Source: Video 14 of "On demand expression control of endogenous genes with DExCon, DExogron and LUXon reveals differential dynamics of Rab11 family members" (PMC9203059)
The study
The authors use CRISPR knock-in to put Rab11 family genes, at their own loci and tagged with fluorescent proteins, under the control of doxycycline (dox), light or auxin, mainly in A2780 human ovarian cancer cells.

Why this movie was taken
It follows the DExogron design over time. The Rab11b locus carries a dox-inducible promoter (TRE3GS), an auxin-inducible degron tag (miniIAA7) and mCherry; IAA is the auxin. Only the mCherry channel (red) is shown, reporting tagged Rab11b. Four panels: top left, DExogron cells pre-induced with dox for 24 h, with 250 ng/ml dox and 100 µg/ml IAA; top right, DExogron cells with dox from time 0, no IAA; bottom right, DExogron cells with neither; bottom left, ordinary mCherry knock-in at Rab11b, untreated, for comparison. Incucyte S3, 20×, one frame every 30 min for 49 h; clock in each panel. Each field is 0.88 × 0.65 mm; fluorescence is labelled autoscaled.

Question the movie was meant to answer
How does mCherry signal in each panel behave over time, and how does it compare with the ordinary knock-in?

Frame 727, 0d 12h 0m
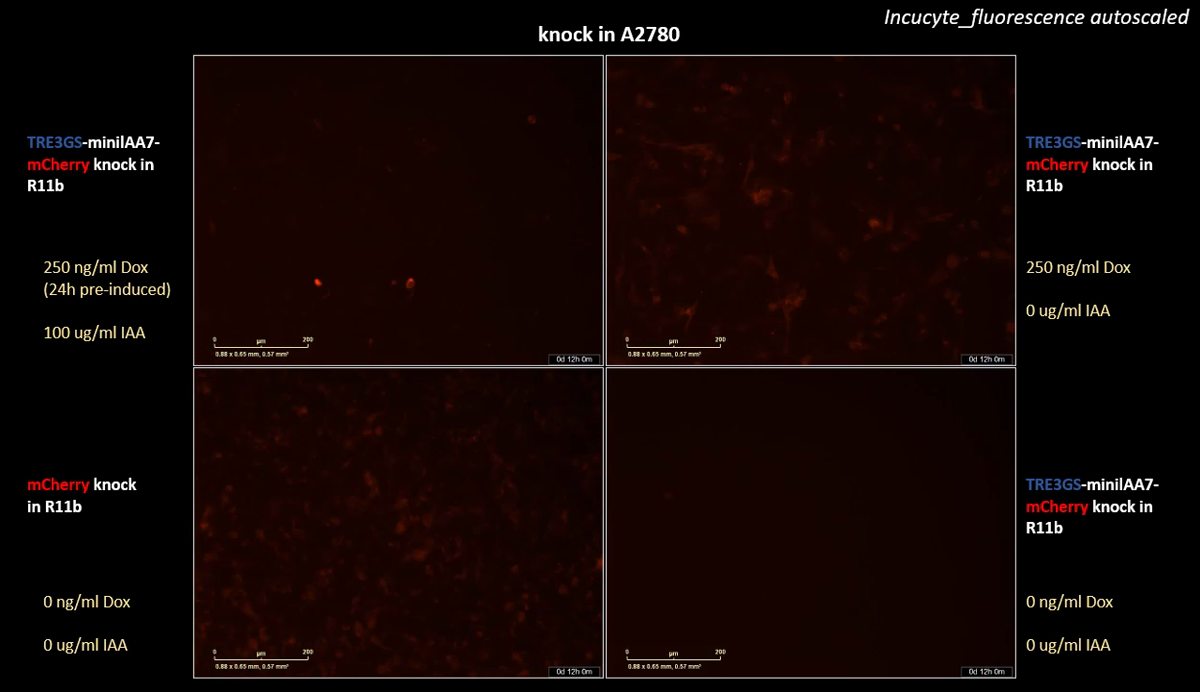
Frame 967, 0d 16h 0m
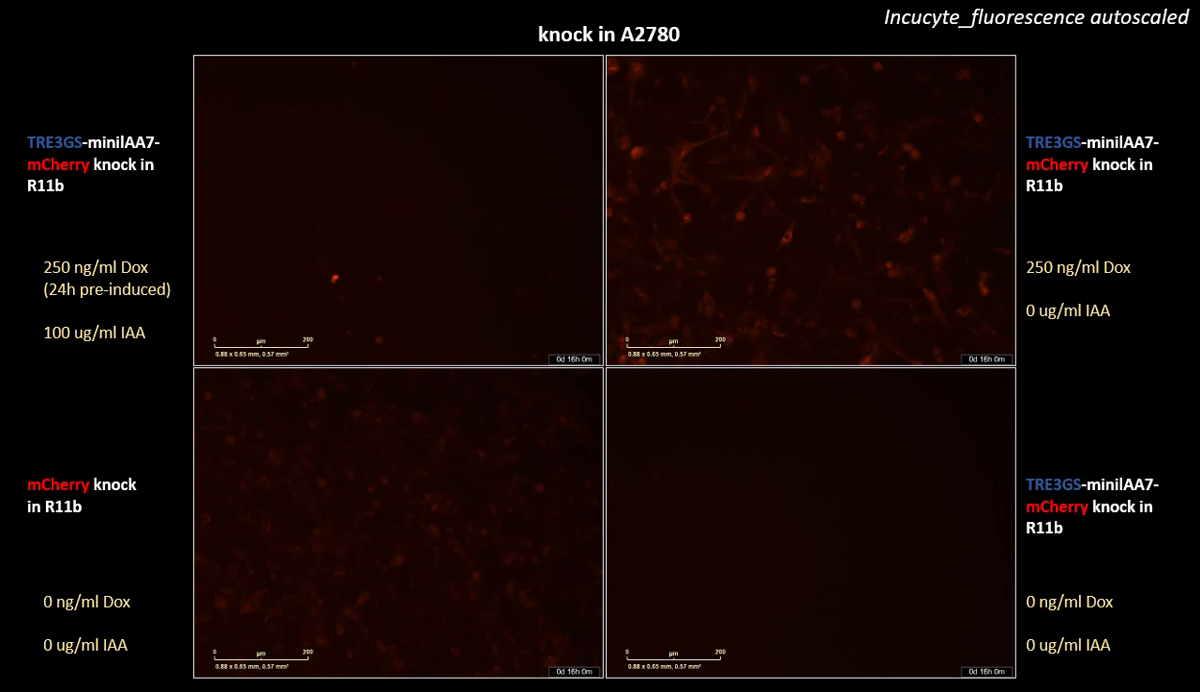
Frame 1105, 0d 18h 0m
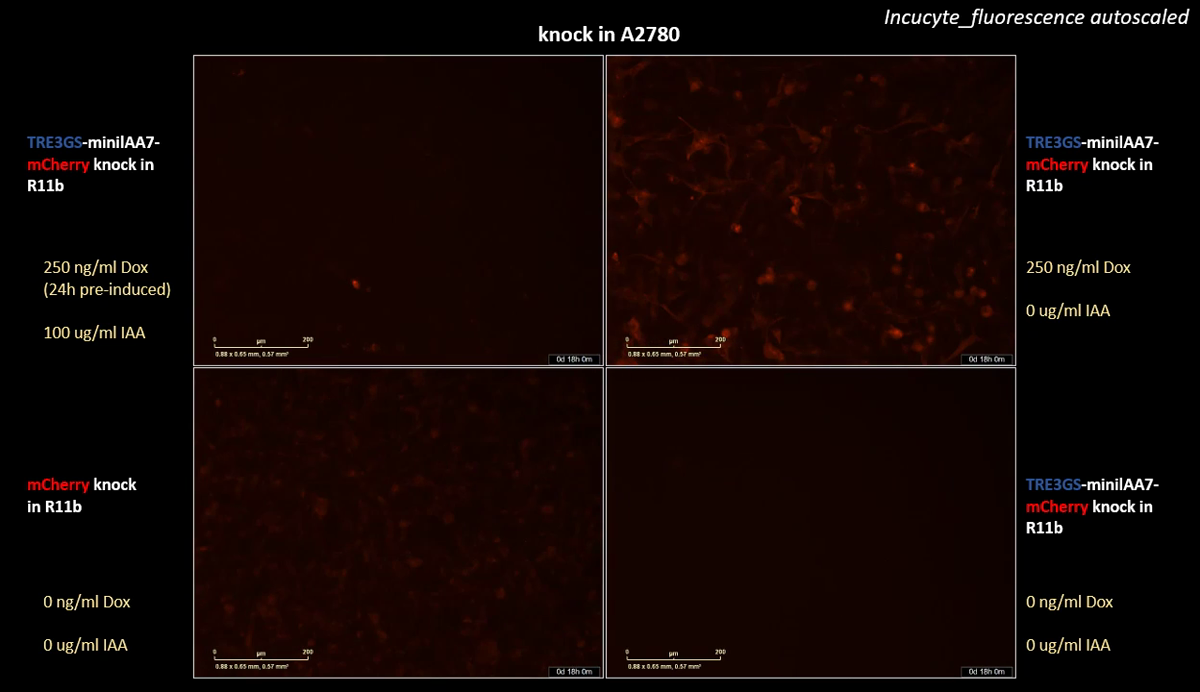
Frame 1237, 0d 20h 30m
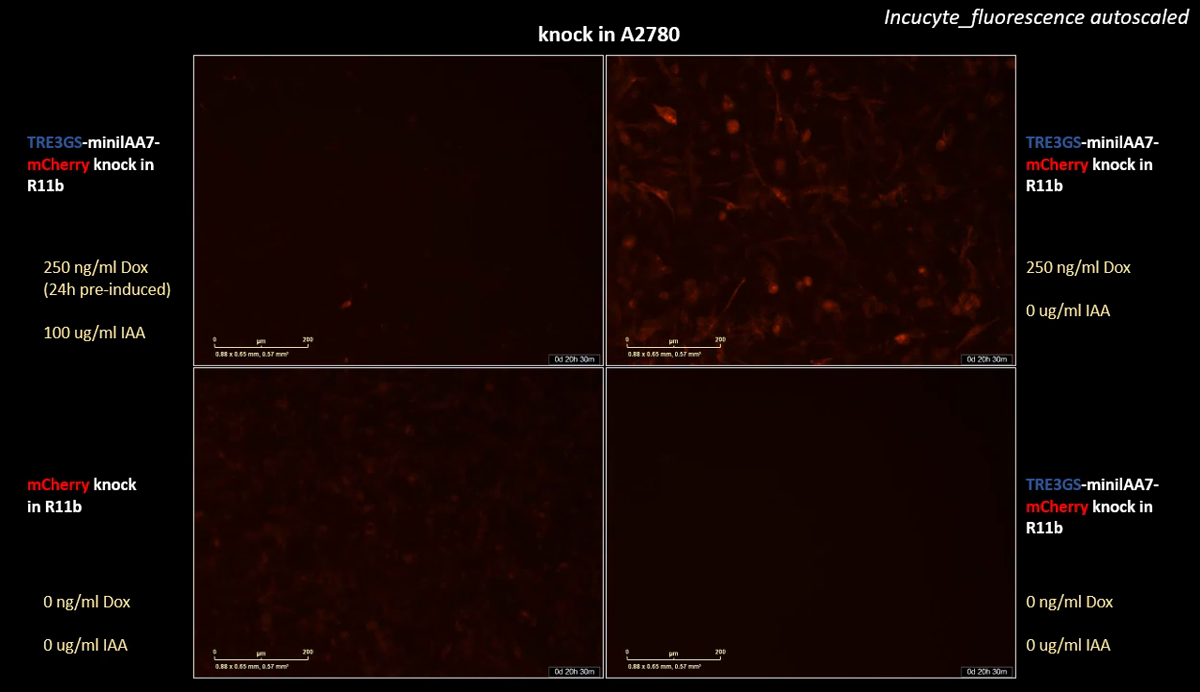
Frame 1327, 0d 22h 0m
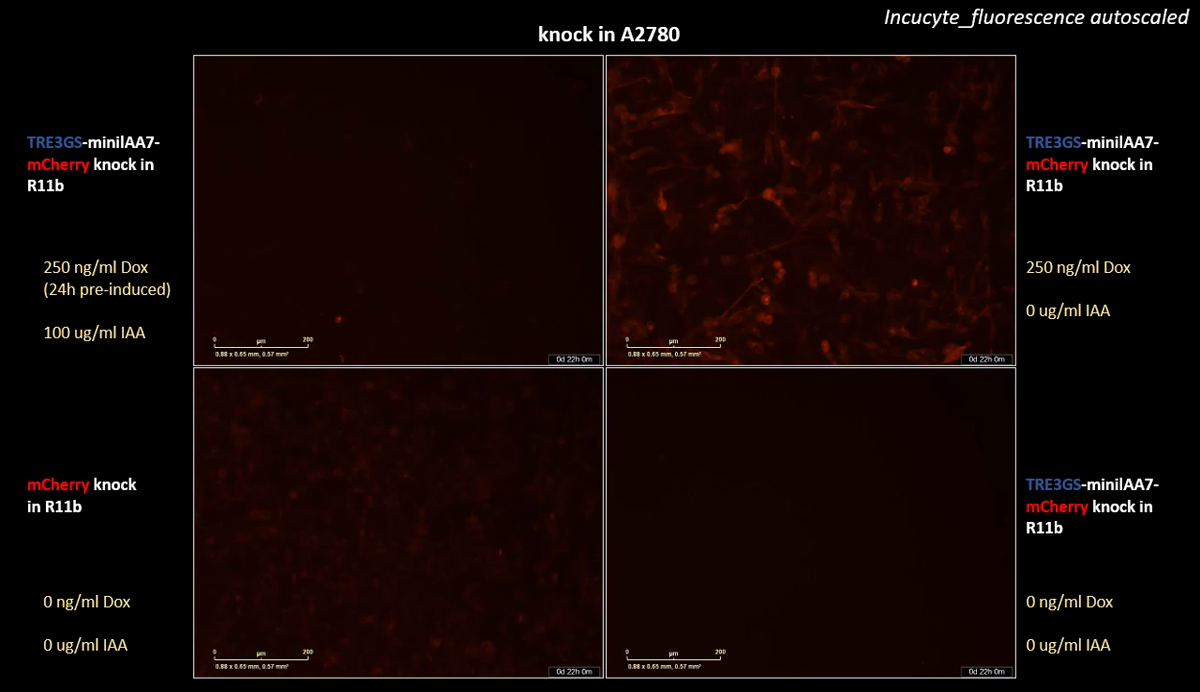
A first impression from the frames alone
Rab11b rises almost linearly to about 22 h, bends sharply, peaks near 28 h, then falls: not a simple approach to steady state. The frames and earlier readings give near-constant absolute gains from 7 to about 22 h. The gain then roughly halves, stops near 28 h, and the field loses about a quarter by 49 h without a matching fall in the knock-in. If loss simply grew with the pool, the rise should bend gradually from the start and then hold. My inference is that a stable protein accumulates until drive drops, for example through dox depletion, TRE3GS silencing, transactivator loss, or feedback or stress from excess Rab11b. I earlier invoked dilution by division, but this is weak: daughters that stay in the field keep the same total mCherry, so division lowers signal per cell, not per field. Net export, death or detachment of bright cells, a focus change or bleaching remain possible.

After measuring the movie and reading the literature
Rab11b's bend and fall exaggerated by display drift
The movie shows switched-on Rab11b climbing, bending at about 22 hours and then losing a quarter of its signal, but its reference field also appears in another of the paper's movies with a very different brightness history, so the shape cannot be trusted and is probably a milder rise, plateau and small fall.

What could not be tested comes first: there are no raw images, no cell counts and no second copy of the induced field, so its own brightness scale was never measured.

Cells carrying an inducible, degron-tagged Rab11b were given doxycycline and filmed for 49 h. The first reader saw the red signal climb almost linearly to 22 h, bend, peak near 28 h and lose a quarter, with no such loss in the ordinary knock-in, and inferred that the drive for synthesis drops. In this one field the displayed curve is as described: gains of 0.6-1.0 units/h fall to 0.38, then 0.26, then below zero, and the end is 26% under the peak. The bend is soft: a smooth curve fits 6-28 h almost as well, and parts of the field peak anywhere from 20 to 46 h.

The brightness scale is the problem. The knock-in panel is the same field as in Video 17. There it brightens 2.9-fold as cells fill it; here 1.1-fold. For the same cells the ratio between the movies falls in 7 of 7 estimators, by about half or more from 7 to 28 h and by another 13-23% to 48 h. The pictures show it: a crisp, crowded layer in one, a flat haze in the other. The control 'no matching fall in the knock-in' is thus unreliable.

If the induced panel shares the drift (inferred), its level at 46-50 h is 3-14% below that at 28 h, and about 7-21% below its later, corrected peak. The slowing at 22 h shrinks in all seven estimators but stays at 43% in one. The drift therefore accounts for part, perhaps most, of the effect, not all of it. The one other DExogron-Rab11b field, Video 15, has no bend at 22 h and a 28/48 h ratio of 0.94 (0.86-1.04). Fig 6L rounds off at 25-31 h and slips about 8%, so a modest ceiling is already plotted.

Against this reading: relative to the knock-in, the induced field falls in 3 of 3 movies, including one without a degron on Rab11b; and shading contrast in the empty panel shrinks in Video 17 too, so it does not prove a movie-wide gain change.

The cause of the residual fall is untested. Dox or medium exhaustion is plausible from Fig 6L, but blots rising to 72 h and a plate-reader plateau in non-degron lines count against a general loss of drive. Feedback from excess Rab11b is unlikely, since pre-induced cells keep rising.

One caution: Video 13 left and Video 17 top right are the same recording (r 0.97) under labels that differ in the Rab11a degron. I report this as seen. Fixed-scale images with cell counts would settle the rest.

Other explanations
(1) A real late fall in synthesis from dox or medium exhaustion, about 35% as a contributor to the residual; untested (no dox re-addition, no mRNA). For: Fig 6L dox curves turn over about 25-31 h after the run starts despite different dox histories, and the dox + 0.5 ug/ml IAA curve drops to near baseline; mNG-Rab11a in Video 15 TR falls to 0.79; A2780 mNG-Rab11a declines late in Fig 5D. Against: blots of a non-degron line rise 24 to 72 h and plate-reader signal holds to 57 h; mNG in Video 15 TL holds, 0.95 (0.85-1.05), and mNG in Video 17 TR rises, 1.22.
(2) Feedback or stress from excess Rab11b, about 5%. Against: pre-induced cells go on rising about 30 h more (my reading of Fig 6L); the paper reports no change in growth.
(3) Promoter silencing or transactivator loss, about 5%; untested.
(4) Basal degron turnover exposing a drop in drive, about 10%: induced/knock-in ratios 0.70 and 0.75 with the degron on Rab11b, 0.81 without; intervals overlap, so not distinguished.
(5) Bleaching, export or detachment of bright cells: untested, not excluded for the residual. Bleaching alone fits poorly with the knock-in's 2.7-2.9-fold rise in Videos 15 and 17.
(6) Real fall with Video 14 correct and Video 17 drifting upward, about 12%. Against: the filling field and Fig 6L.
(7) Focus: sharpness steady, unlikely.

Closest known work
Nearest, and the only paper opened: PMC9203059 (source). Same: DExogron-Rab11b under dox, rounded peak and small late fall plotted (Fig 6L), similar peaks in Figs 5H and 6-S4C. Differs: normalised to confluence, pre-treated cultures, smaller fall, no sharp break. Left as new: nothing biological; only the display mismatch between Videos 14 and 17. Search abstracts only, not opened: PMC10494183 (uniform Tet-On activation needs sustained rtTA) and PMC11803382 (silencing of dox-inducible promoters in iPSC cardiomyocytes); PMC3127819 (modelled tTA loop in CHO). Loss of dox in warm medium is established knowledge; the search found no direct test here.

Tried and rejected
Background choice (four variants) does not move the displayed peak but changes the fall from 11% (none removed) to 26-29%. Saturation, colour-map nonlinearity and focus rejected. Model ranking on Video 14 loses its meaning once the gain drifts. TR of Videos 14 and 15 are not the same field. mNG curves from the merges are step-like and carry little weight. Shading contrast as proof of a movie-wide gain change: weakened, since Video 17 shows a smaller fall of the same kind. Cell counting not possible: no phase or nuclear channel. Two literature angles gave no direct precedent.

